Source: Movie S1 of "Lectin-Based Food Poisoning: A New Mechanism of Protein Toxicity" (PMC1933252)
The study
The authors make holes in the plasma membrane of cultured cells and of gut tissue, with a laser or a needle, and test whether plant lectins affect how cells deal with such wounds. They follow dyes that cannot cross an intact plasma membrane.

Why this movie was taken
It is the condition with extracellular calcium and no lectin, for comparison with calcium-free and lectin-treated cells. The cells are BS-C-1 (monkey kidney epithelial line), at 37 °C in medium containing FM 1-43 (green). This dye fluoresces only in a lipid environment such as membrane; it does not cross the bilayer, so it reaches internal membranes through a disruption, or slowly (minutes to hours) by endocytosis. Single-panel confocal time-lapse. An infrared laser wounds 9 cells at the second frame (circular profile, 6.7 µm diameter); white arrows mark the sites and are already drawn in the first frame. Stated interval 15 s, 5 min total; the file has 26 frames, so exact timing is uncertain. No clock is printed. Scale bar 10 µm.

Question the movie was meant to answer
After laser wounding with calcium present, where does green staining appear in each cell, if at all, and how does it change over time?

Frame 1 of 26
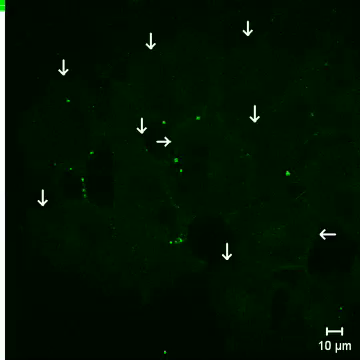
These BS-C-1 kidney epithelial cells are intact, and their plasma membranes are keeping FM 1-43 out of the cytoplasm. The dye can insert into the outer leaflet but cannot cross it, so the abundant membranes inside (ER, mitochondria, nuclear envelope, vesicles) stay almost dark, with only a faint haze over the cells. The cells form a loose sheet: the larger dark ovals are about as dark as the bare area outside it, so they are probably gaps between cells rather than nuclei. Scattered bright puncta, some in short rows along the edges of these gaps, are probably endosomes that took up dye from the surface by endocytosis, though a few could be dye aggregates. Few cell borders stand out, so surface staining is weak in this optical section.

The arrows mark nine sites still to be wounded; none yet shows local staining, making this the baseline. Eight sites lie at cell edges facing a gap or the outer margin, whereas the ninth lies within the sheet. A hole will let in dye and calcium together. In other cells, calcium entering through a wound triggers lysosome exocytosis followed by endocytosis of damaged membrane [PMC4814109]; laser-wounded endothelial cells reseal in about 30 s [PMC11672324]. With calcium present, a cell that reseals should take up dye near the wound and then stop; one that fails should keep filling, its internal membranes brightening progressively. FM 1-43 therefore reports how long each breach stays open.

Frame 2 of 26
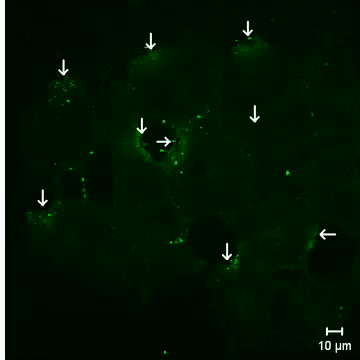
The laser has breached the plasma membranes, and FM 1-43 is reaching membranes inside the cells. Fresh staining appears at eight of the nine sites, as hazy patches with puncta reaching roughly 10-20 µm from each wound, while the rest of each cell and its unwounded neighbours stay dark. At the central gap, staining from two wounds lines the facing edges of two cells. The dye probably stays local because it binds the first ER and vesicle membranes it meets. Such sudden staining, confined to the wounds, fits entry through holes rather than slow endocytosis. The puncta could be stained vesicles, some perhaps recruited for repair, or membrane fragments.

The ninth site, within the sheet, shows no staining: the laser may have failed to breach that cell, or the wound may have let in too little dye or lie out of focus. One time point cannot show whether any hole has sealed.

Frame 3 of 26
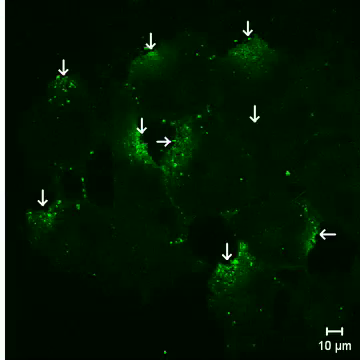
All eight stained cells took up more FM 1-43 over this interval, so their wounds probably stayed open for at least part of it. Dye that had already entered could also still be binding membrane. The cell at the lower central wound changes most: its stained area grows at least fivefold, to a patch about 30 µm across, and this wound was only beginning to stain one frame earlier. The two cells flanking the central gap brighten strongly, while the upper-left cell gains little, which could mean a smaller or earlier-sealed hole. The grainy texture suggests many small vesicles or ER fragments. Even so, no cell has filled throughout, so uptake remains limited to the wound region.

New puncta also appear away from the wounds, several in rows along probable cell edges. Calcium-triggered exocytosis could expose vesicle membrane to dye, or endocytosis could internalise it; drifting debris is also possible.

The ninth site is still dark, making a late-appearing stain there less likely. Sealing will show as a plateau in the coming frames.

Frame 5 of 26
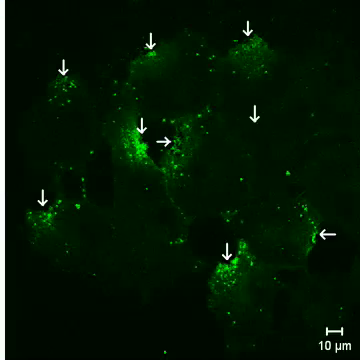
Most of the wounded cells have probably stopped or nearly stopped admitting FM 1-43, which fits resealing by roughly 35-45 s after the laser hit. Staining at five of the eight wounds holds steady or fades slightly, and the haze right of the central gap thins, leaving discrete puncta. Puncta far from the wounds keep their brightness, which argues against general bleaching or a focus change. Saturation of nearby membrane could also slow brightening, so the plateau must last.

Three cells still gain stain. The cell left of the gap gains about two thirds again, mostly by frame 4, and its stain spreads farther inward; the lower-central and lower-left cells gain about a quarter. Their wounds probably sealed later or are still leaking. In the lower-central and far-right cells a faint haze also starts to appear deeper, toward the cell centre, so dye is either still entering or already moving inward along connected membranes such as ER.

A few more puncta appear beyond the wounds, notably above the cell left of the gap, probably stained endosomes or exocytosed vesicles, though debris remains possible. The ninth site remains dark.

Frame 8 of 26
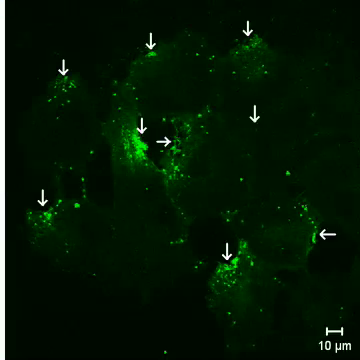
The wounded cells now differ more clearly, roughly 70-90 s after wounding. Staining near the upper-middle, upper-right, far-right and lower-central wounds fades slowly and that at the lower-left wound holds, which strengthens the case that these cells have resealed; the upper-left cell gains only slightly. The haze thins in the upper-middle and upper-right cells, leaving compact staining at the wound edge and, in the latter, scattered puncta too. In the lower-central cell, wound staining fades while haze near the cell centre brightens, so dye is probably moving inward along ER or by vesicle traffic, though a small leak could add to it.

The cell left of the gap gains about a fifth more stain and its faint haze extends farther through the cytoplasm. Dye may be spreading along connected membranes after sealing, or a small leak may persist. Either way, the gain is much slower than at first.

At the lower tip of the gap, about 20 µm from the wound in the cell on its right, staining steps up at frame 7 as new puncta join those already there, while that cell's arrowed wound does not brighten. Endocytosis, vesicle fusion or a small second breach at this edge could explain it.

At the ninth site a barely detectable speck appears in the current frame.

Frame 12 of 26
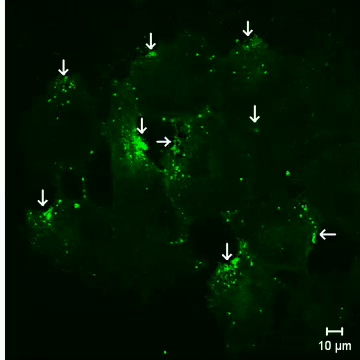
Entry of FM 1-43 at the eight stained wounds has probably ended, roughly 2-2.5 min after wounding, so their patched membranes are probably holding. The cell left of the gap, the one suspected of leaking, reaches a plateau and its haze stops advancing. This makes a persistent leak less likely and fits sealing that was merely later than in its neighbours. Haze keeps thinning near the upper wounds, while most puncta there stay almost in place, probably because the dye is held in vesicles or membrane remnants near the repair sites.

Some dye does travel deeper. As wound staining fades in the lower-central cell, faint haze around its centre brightens further and then levels off, and a weaker haze gathers beside the probable nucleus of the cell right of the gap. Unwounded cells do not change, so this is probably entered dye redistributing along ER or by vesicle traffic rather than general endocytosis, although a slow leak could look similar.

At the ninth site, the barely detectable speck becomes a small, faint spot in the current frame. This could be an endosome or membrane fragment drifting into focus, or a very small late dye entry. It is much weaker and later than staining at the other wounds, so it does not yet show that this cell was breached.

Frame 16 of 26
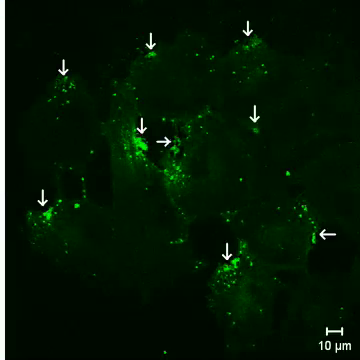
The edge at the lower tip of the gap gains stained membrane a second time, while the other breached cells hold steady or fade, roughly 3-3.5 min after wounding, as resealed cells should. About 20 µm from the wound in the cell right of the gap, the existing puncta become a denser, hazy cluster, slightly by frame 15 and clearly by frame 16, a gain of nearly half. The membrane at that cell's arrowed wound does not brighten, so reopening of the original hole is not the simplest reading. A small second tear at the stressed cell edge could be admitting dye; exocytosis followed by endocytosis is also possible, since in endothelial cells endocytosis rises near wounds after they reseal [PMC11672324].

The cell left of the gap loses haze and some puncta, further weakening the idea of a leak. Part of this loss falls in the same frame as the gain at the tip, so a local shift of the two edges in focus cannot be excluded. Faint haze beside the probable nucleus of the cell right of the gap keeps building slowly.

At the ninth site, the spot strengthens gradually and stays put, making drifting debris less likely. It may mark slight membrane damage or local endocytosis, but the cell does not fill.

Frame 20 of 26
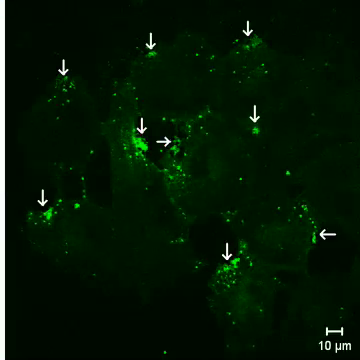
The late-stained edge at the lower tip of the gap has probably stopped gaining FM 1-43, about 3.5-4.5 min after wounding. Much of the added staining is gone one frame after its peak and more fades by the current frame, leaving discrete puncta, so the uptake looks brief, as expected if a small second tear resealed or a burst of membrane turnover ended. The arrowed wound in the same cell stays unchanged, so the original patch probably held. Haze and fine puncta also fade in the cell left of the gap, through dye loss or movement out of focus. The lower-left cell holds its stain through frame 19; a dip in the current frame alone does not yet show a loss. The faint haze deep in the lower-central and far-right cells no longer rises, while that beside the probable nucleus right of the gap still builds slowly.

The ninth site gains: its spot brightens and widens to about 4-5 µm without moving. Its slow growth exactly at the laser target now makes a drifting endosome or fragment unlikely, so the laser probably did affect this cell. Stained membrane may be accumulating there by local endocytosis or vesicle fusion, or a minute leak may be feeding nearby membranes. The confined staining argues against a large open hole.

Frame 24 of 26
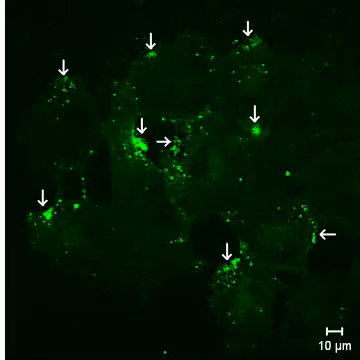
The eight breached wounds still show no new entry of FM 1-43, roughly 4.5-5.5 min after the laser hit, as expected if the patches are durable. Most of their strongly stained membrane stays beside the wounds in unmoving puncta. The lower-central cell, which had taken up dye over the largest patch, loses nearly a fifth of its staining, mainly haze, and the far-right cell fades similarly; reference puncta elsewhere do not dim, so dye loss or redistribution is more likely than bleaching. At the lower tip of the gap, the late-stained edge loses more haze and keeps its puncta, further evidence that its uptake was brief. Faint haze beside the probable nucleus right of the gap still builds, so slow redistribution inward, or a very small leak, continues there.

The ninth site gains most: its stained membrane keeps brightening and widens to about 5-6 µm, close to the laser profile, with a faint halo now reaching slightly beyond it and a few new puncta alongside. The diffuse halo fits a minute or slowly developing leak feeding dye to nearby membranes somewhat better than endocytosis alone, which should give mainly separate puncta. Vesicles gathering or fusing at damaged membrane could also contribute. Dye entry here is therefore not clearly finished, but the cell does not fill, so any leak is small.

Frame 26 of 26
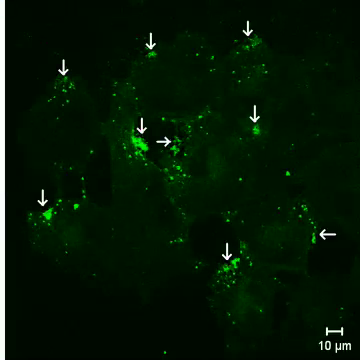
The ninth cell has possibly stopped gaining FM 1-43 too. Its stained membrane dims over two successive frames, the halo around it shrinks a little, and what remains is a smaller, grainier cluster at the laser target. The dimming only returns it to its level of about one minute earlier, and fainter haze farther into the sheet does not fade, so two frames make an end to dye entry likely rather than certain. A minute, late-developing breach that resealed would fit, as would a burst of local membrane turnover whose dye is now washing out or dispersing. Local movement out of focus is possible, but staining at the other wounds barely changes, which argues against a general focus shift or bleaching.

The other eight breached wounds gain no obvious stain, roughly 5-6 min after the laser hit. Their strong staining stays beside the wounds; deeper membranes in several of these cells carry only a weak haze, now steady except beside the probable nucleus right of the gap, where it is still slightly brighter. With calcium present, none of the nine cells filled with dye, so probably all resealed any breach: most within one to two minutes, with the ninth site's weak, late uptake as the exception.

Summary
FM 1-43 fluoresces in membrane but cannot cross it, so its entry shows how long a wound stays open. Intact BS-C-1 cells kept their internal membranes nearly dark (frame 1). After the laser hit at frame 2, dye reached membranes beside eight of nine wounds at once and spread further by frame 3. Staining levelled off or faded at five wounds by frame 5 (about 35-45 s); the lower-central and lower-left cells gained about a quarter more before levelling off by frame 8, and the cell left of the central gap gained until about frame 9 (about 85-105 s). Strong staining stayed local to the end (5-6 min), so these cells probably resealed. A weak haze nonetheless built up deeper in several wounded cells, but not in unwounded ones. In other cells, calcium entry drives repair through lysosome exocytosis and endocytosis [PMC4814109]; neither was identified here. Exceptions came later: stepwise staining at a cell edge below the gap (frames 7 and 16), and a small spot at the ninth site, growing from frame 12 to frame 24 and dimmer by frame 26.

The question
Staining appears beside the wound in eight cells at frame 2, expands by frame 3, then plateaus or fades, in five by frame 5, in most by frame 8 and left of the gap by about frame 9. The ninth cell has only a small spot, faint at frame 12, largest at frame 24. No cell fills. Total added stain ends only about 1.2 times its frame 3 level, whereas in the paper's calcium-free movie it reaches about 5 times and is still rising, so the plateau here is not simply saturation of all available membrane. Isolated puncta keep their brightness, so bleaching is not the main cause either. Together these support calcium-dependent resealing. The movie does not show the mechanism, very small leaks cannot be excluded, and the ninth cell may never have been fully breached.

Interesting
1. The ninth cell stains about two minutes late, exactly at its target, which is the only one within the sheet rather than at a free edge. Sublethal damage may have opened a minute leak, or triggered local endocytosis; after laser wounding, endothelial cells raise endocytosis near the wound once it has resealed [PMC11672324]. The timing is clear; the cause is not. Calcium imaging with a second impermeant dye would detect a leak, and endocytosis inhibitors would test uptake.

2. The cell right of the gap gains stain at its lower edge twice, at about 1-1.3 min and 3-3.5 min, some 20 µm from its wound. Tension could have caused a second tear, or membrane turnover rose there. I am moderately sure the uptake is real, although the neighbouring edge dims in the same frame as the second rise, so a local focus change is possible. Calcium imaging and reduced myosin contractility could separate these.

3. Haze near the wounds gives way to lasting, nearly immobile puncta and compact patches, while faint haze gathers deeper, clearest in the lower-central cell and beside the probable nucleus right of the gap. Dye may redistribute along ER or by vesicle traffic, or leak in slowly. I am confident both persist, not what membranes they are. Removing external dye at two minutes would separate redistribution from leak, and lysosome, endosome and ER markers would identify the membranes.

